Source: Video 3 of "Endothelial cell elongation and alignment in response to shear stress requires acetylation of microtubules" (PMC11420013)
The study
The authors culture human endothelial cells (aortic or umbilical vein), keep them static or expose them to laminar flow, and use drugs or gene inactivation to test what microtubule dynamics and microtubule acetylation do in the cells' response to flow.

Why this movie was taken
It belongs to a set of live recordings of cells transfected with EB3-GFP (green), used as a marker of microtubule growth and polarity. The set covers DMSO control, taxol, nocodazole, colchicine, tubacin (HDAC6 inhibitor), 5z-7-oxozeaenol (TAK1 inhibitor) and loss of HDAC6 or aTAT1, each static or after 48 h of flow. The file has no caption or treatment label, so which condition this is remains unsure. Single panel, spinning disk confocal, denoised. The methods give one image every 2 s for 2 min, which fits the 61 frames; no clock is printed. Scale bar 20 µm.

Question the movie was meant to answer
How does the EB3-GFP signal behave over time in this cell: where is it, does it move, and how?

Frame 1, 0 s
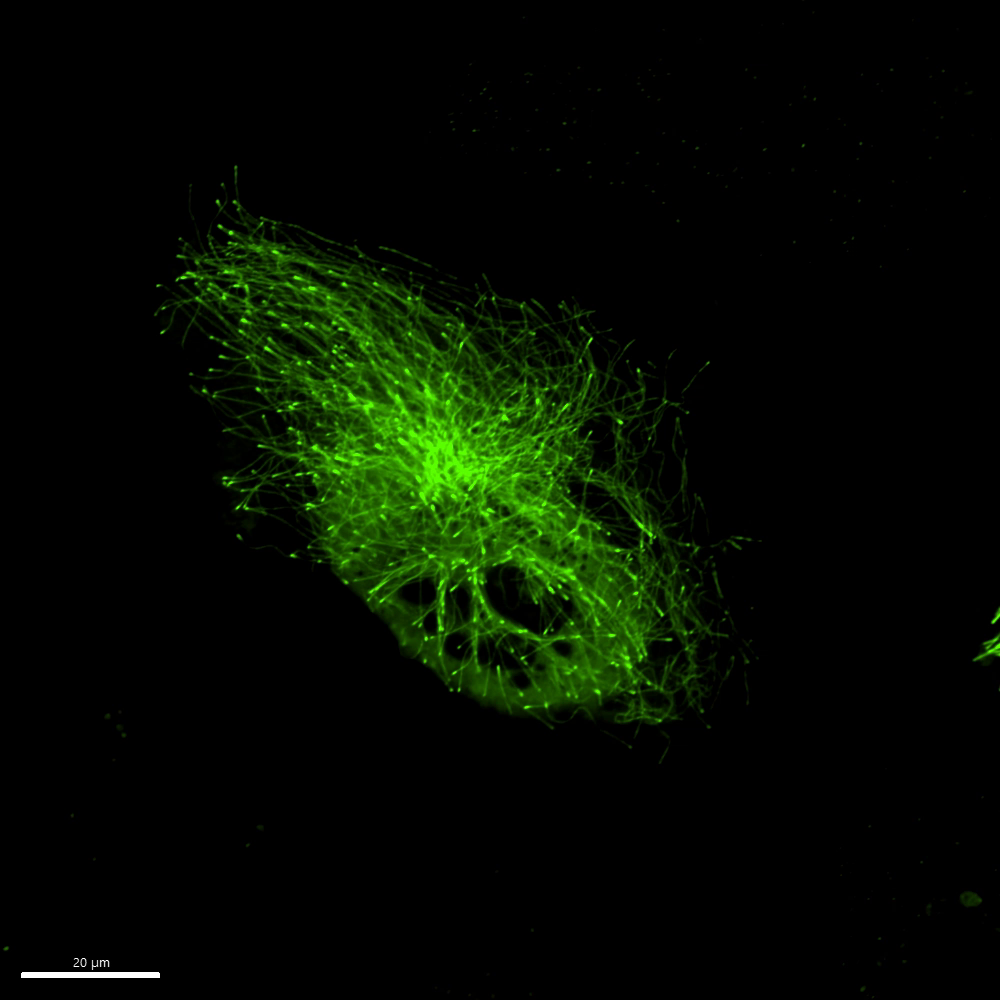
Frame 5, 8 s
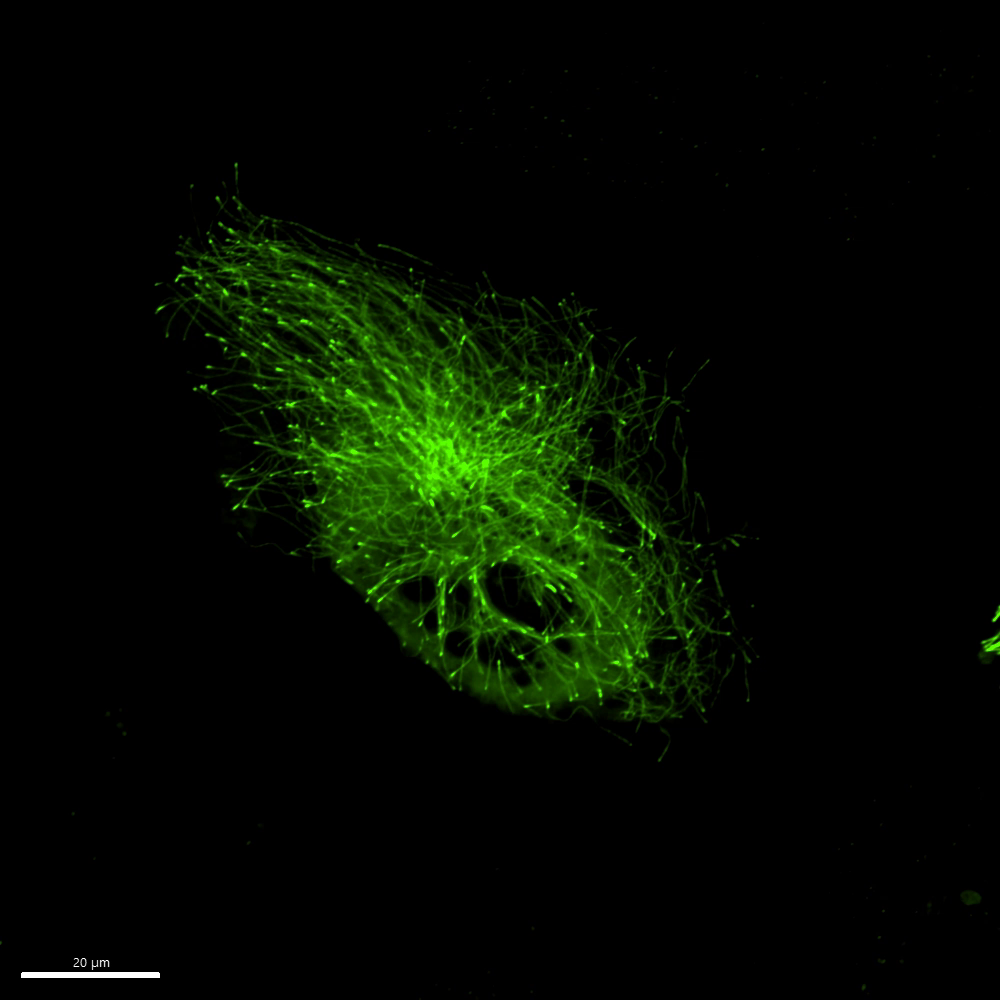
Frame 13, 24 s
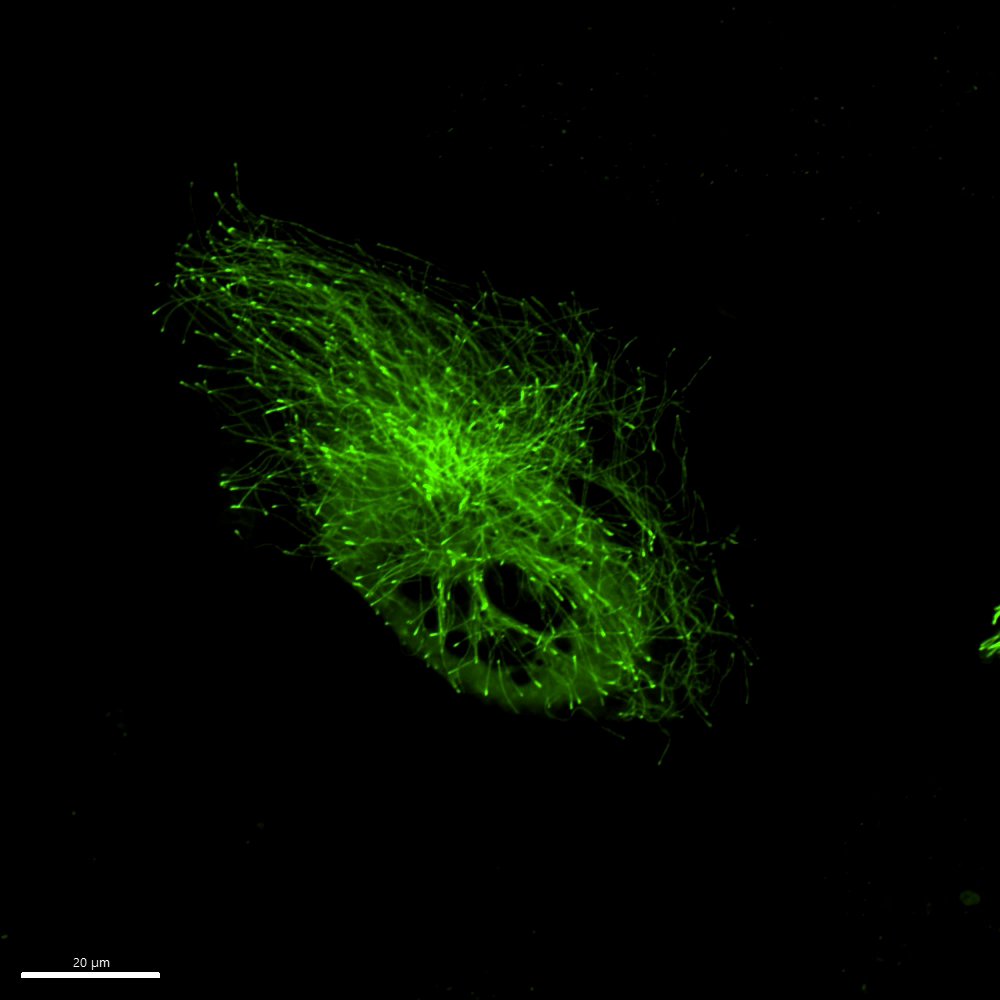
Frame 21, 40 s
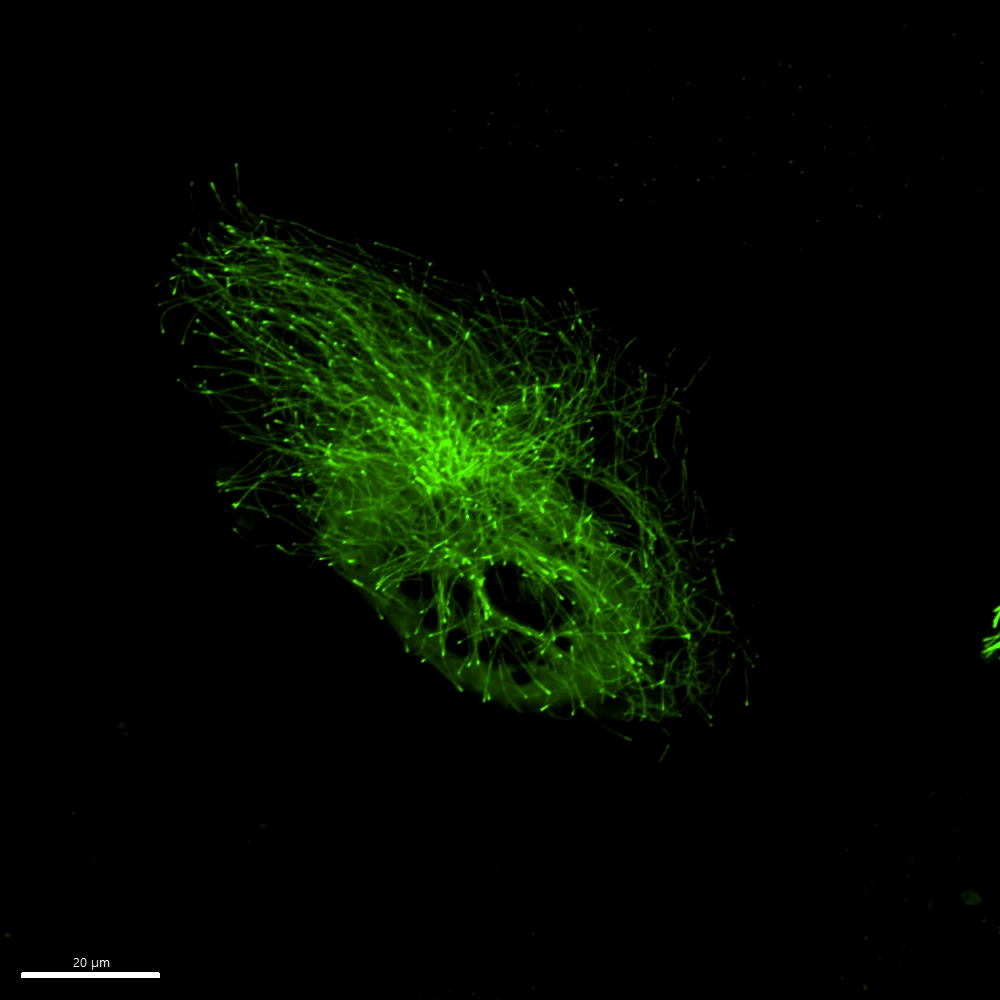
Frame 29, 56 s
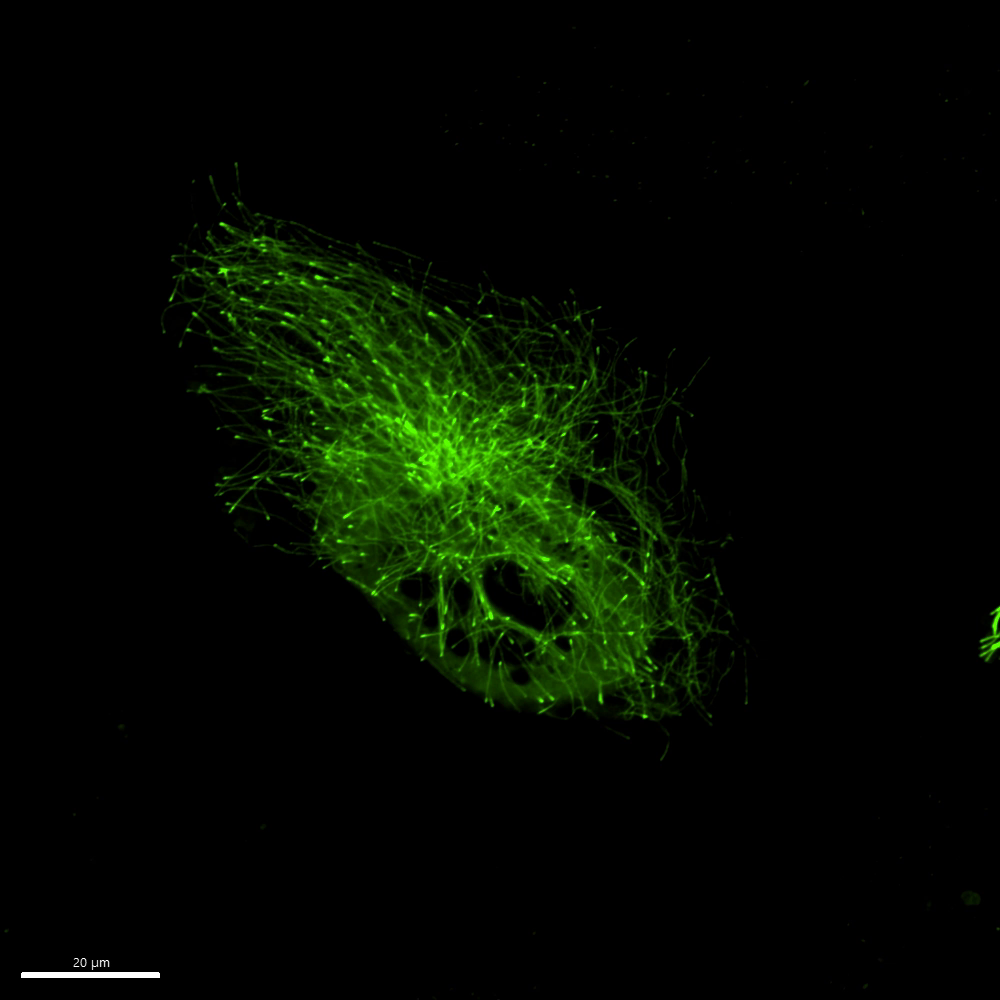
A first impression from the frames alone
A growing end stops once it reaches the level of its stationary neighbour. Seen: at 0 s one microtubule projects farther than the other. The shorter one lengthens steadily until both ends lie at nearly the same distance from the extension by about 60-72 s, then it nearly stops and the pair stays level to 120 s. Inference: both may meet a common boundary, such as an unlabelled cell edge or a cortical capture site, so part of the pausing is positional rather than caused by the drug. Earlier notes recorded the growth and the stop but not that the stop coincides with levelling against the neighbour. One pair could level by chance.

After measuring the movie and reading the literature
Microtubule end pauses near neighbour, then passes it
In one cell that resembles the paper's nocodazole panel, one microtubule grew unevenly, paused just short of its neighbour's level, and then grew past it while the neighbour shrank slightly, so the two did not stop at a shared line.

No membrane or cortical label exists here, so the boundary idea cannot be tested directly, and the tests that could be run do not support it.

Two microtubules project from the tip of this cell's extension. The first reader saw the shorter one grow until level with its neighbour and then stop. The approach is real: the vertical lag fell from 4.8 µm at 2 s to 0.6 µm at 74 s while the neighbour hardly moved. The stop is not lasting. The end paused and slipped back slightly at 74-86 s, then grew again at about 1.6-2.0 µm/min, drew level near 104 s and was 0.8 µm beyond its neighbour at 120 s. Part of this reversal was the neighbour withdrawing. Vertical drift after the first frame is too small to explain it.

Growth was uneven throughout: 1.7 µm/min in the first 20 s, well short of the neighbour's level, then nearly 5, then the pause. That pattern is common. Automatic tracking found fast, slow, then renewed growth in 51 of 71 long, moving tracks in the outer 7 µm of this cell, and only 14 of those 51 slowed within 1.5 µm of the envelope. Pausing ends were no nearer a neighbour's level than growing ends (0.45 versus 0.47 µm, 26 paired tracks). Video7 gave 63 of 92, and 0.32 versus 0.34 µm. Crowding makes the levelling test weak.

Do ends slow at a common outline? With one outline, yes (1.09 versus 1.79 µm/min, p=0.044); with a tighter one, no (p=0.27); in Video7, no (p=0.75). A boundary is therefore not shown, and not excluded.

The cell resembles the static nocodazole panel, and the authors describe a 'pulsatile reduced trajectory' for that drug. I put uneven growth with a coincidental pause at about 65%. Whether nocodazole causes it is untested: no untreated static cell was measured, and the only two long tracks in Video5, which resembles the control-flow panel, showed the same pattern.

Slow, tethered growth at the cell margin is known in HeLa cells (PMC4995097), and limits set by the boundary are modelled (PMC5962052). One observation still favours an edge: the end finished within 1 px of the neighbour's earlier farthest position, and its shaft bent from about 104 s while its tip crept on. The cause of the bend is unknown. The source paper's stills and legends do not mention levelling. Nothing firm remains as new.

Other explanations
1. Shared cell edge or cortical capture contour, about 20%. For: L's final position matches R's outermost position; the shaft bends while the tip creeps forward; in one test, fast outward ends within 1.5 µm of an envelope from the first half slowed to 1.09 µm/min versus 1.79 deeper in (34 and 82 tracks, p=0.044; pauses 12/34 versus 15/82, p=0.057). Against: a tighter envelope removes it (1.12 versus 1.56, p=0.27; pauses 11/36 versus 27/88, p=1.0), Video7 lacks it (1.63 versus 1.77, p=0.75; pauses 6/28 versus 22/75, p=0.47), and 12-14 tracks lay beyond the early envelope; no levelling effect in a check.
2. Focus change or bending makes the projected length stall, about 10%. For: bend from about 104 s. Against: the pause at 74-86 s came first, with a compact tip. A change in height cannot be measured in one plane.
3. Drift, bleaching or denoising, about 5%. Against: vertical drift about 0.5 px after frame 2; L and R move in opposite directions at the end.

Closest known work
Nearest: PMC4995097 (passages opened): in HeLa cells, EB3-marked ends grow almost 2.5 times slower at the cell margin, where they are tethered to the cortex and grow slowly but persistently; CLASPs and KIF21A contribute. Same: slow creep of peripheral ends. Differs: edge visible, many cells, no nocodazole.
PMC5962052 (passages opened): simulations in which ends reaching the boundary undergo catastrophe. Differs: model, epithelial cells.
PMC5665473 (passages opened): EB3 tracking in endothelial cells every 2 s for 2 min; CLASP1 promotes slow growth. No levelling.
PMC8606533 (one passage opened): variability of EB3 growth in cultured cells.
PMC5383399 (abstract only): KIF21B induces pausing.
Left as new: nothing firm; only the unrepeated near-coincidence of one pair.

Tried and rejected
A speed-versus-depth measure with the envelope of the whole movie showed slow ends in the outer 0.5 µm (0.69 versus about 1.1 µm/min); rejected as circular. An envelope from the first half, tested in the second, gave an effect that depended on how the envelope was drawn. Neighbour-level test: no difference. The automatic tracker follows L as one track over 0-120 s (track 3), so it can see real growth, but was not checked by hand elsewhere. It pools ends within one cell per movie, so p-values do not speak for cells. Video5 gave only 2 long tracks; both showed fast, slow, then renewed growth, so this pattern was not shown to be specific to nocodazole. Untested for lack of labels: cell edge, cortical capture sites, force on the shaft.

